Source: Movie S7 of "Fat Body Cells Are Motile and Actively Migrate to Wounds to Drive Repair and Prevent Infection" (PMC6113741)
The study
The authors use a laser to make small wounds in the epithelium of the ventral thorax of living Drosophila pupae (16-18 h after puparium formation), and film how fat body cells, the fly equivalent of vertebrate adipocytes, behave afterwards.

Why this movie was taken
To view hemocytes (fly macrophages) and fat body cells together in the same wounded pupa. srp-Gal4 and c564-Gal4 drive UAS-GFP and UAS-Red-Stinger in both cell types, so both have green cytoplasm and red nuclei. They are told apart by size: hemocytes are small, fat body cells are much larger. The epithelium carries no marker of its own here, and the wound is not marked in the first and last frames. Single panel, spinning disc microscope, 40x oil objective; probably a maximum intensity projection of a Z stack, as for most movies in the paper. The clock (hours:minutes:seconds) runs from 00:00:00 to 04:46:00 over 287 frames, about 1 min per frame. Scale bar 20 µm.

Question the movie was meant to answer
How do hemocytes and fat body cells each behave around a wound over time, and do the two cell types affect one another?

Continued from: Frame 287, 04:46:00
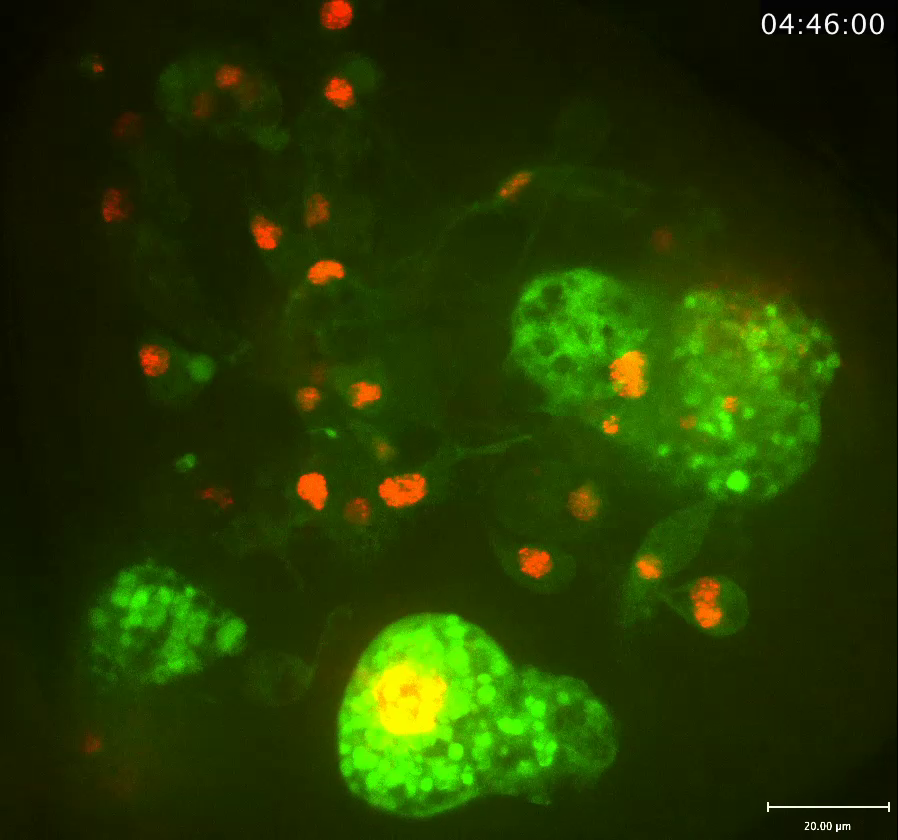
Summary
Hemocytes and fat body cells reach the wound in succession and by different modes of movement. At 00:00 hemocytes lay scattered. By 00:30-00:36 they had crawled inward on branched protrusions at about 1-2 µm/min and formed a cluster about 55 µm across, as expected for chemotaxis. By 01:16-01:23 its core had become a smooth-edged, vacuole-filled disc.

The first fat body cell rose into view at about 00:56, was clear by 01:06 and reached the hemocyte margin near 01:23. It had no lamella, a rounded front and a knobbly rear, which suits the swimming by rear actomyosin waves described in other work (PMC12148041), although no cortical marker shows it here. From 01:31 it wedged into the cluster's edge, blebbing, then cupped the hemocytes, repeatedly switching flanks. Despite backtracking it worked inward: its nucleus lay about 45 µm from the place where hemocytes first converged at 01:23, 19 µm at 02:00 and about 5 µm at 03:34.

Companions came and went, with three fat body cells surrounding the core by 03:46. Most had withdrawn or dimmed by 04:10, and others returned later. Hemocytes stayed throughout, though more dispersed, with some still arriving at 04:46. Fading cues or weak adhesion might explain the departures.

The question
The movie answers this partly. The sequence is clear: hemocytes arrive within about half an hour, and fat body cells at about an hour, with hemocytes already there (00:36-01:23). Hemocytes crawl and persist, whereas fat body cells bleb, cup the core and often detach (01:37, 02:32, 03:34, 04:46).

Influence between them looks mainly mechanical and local. As the fat body cell wedged in, flanking hemocytes shifted 7-10 µm outward, and distinguishable nuclei within 28 µm of the cluster centre fell from about 13-14 (01:00-01:12) to 7-8 (01:31), staying near 6-10 afterward. Overlap and fading nuclear fragments exaggerate that fall, and several core hemocytes held their places, so displacement is partial. In a companion recording with the epithelium labelled, a fat body cell fills the wound from about 00:43 to 01:33 with hemocytes seen mostly around it. Hemocytes may slow or divert fat body cells in turn. Signalling between them cannot be judged without depleting either type, and here the wound edge is unmarked and depth is projected.

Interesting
1. Large fat body blebs appear mainly once the cell meets the cluster (from 01:31). They start smooth and granule-poor, granules follow, and the nucleus can lag by minutes (03:19-03:34). Unwounded swimming fat body cells rarely bleb, and those blebs seemed unrelated to movement (PMC12148041), so blebbing here may reflect contact or confinement. I am confident of the sequence, not the cause. Imaging actin, myosin and lipid droplets, with myosin inhibited in fat body cells, would test it.

2. A hemocyte carries a GFP-rich body (01:37), and a similar pair appears at 03:34. Hemocytes may clear fragments shed by fat body cells. The association is clear, but origin, engulfment and identity over time are uncertain. A fat body-only label with separate hemocyte membrane and phagosome markers would test it.

3. A cell about 21 µm across, packed with vacuoles, has no large fat body nucleus (03:34) and is still present at 04:46. A similar, probably identical cell at 02:01-02:08 has a hemocyte-sized nucleus pressed to its rim with a nuclear fragment beside it. An overfed phagocyte is therefore more likely than a fat body fragment, although the cell was lost from view around 02:16-02:24. Hemocyte-specific markers, lipid dye and 3D imaging would decide.

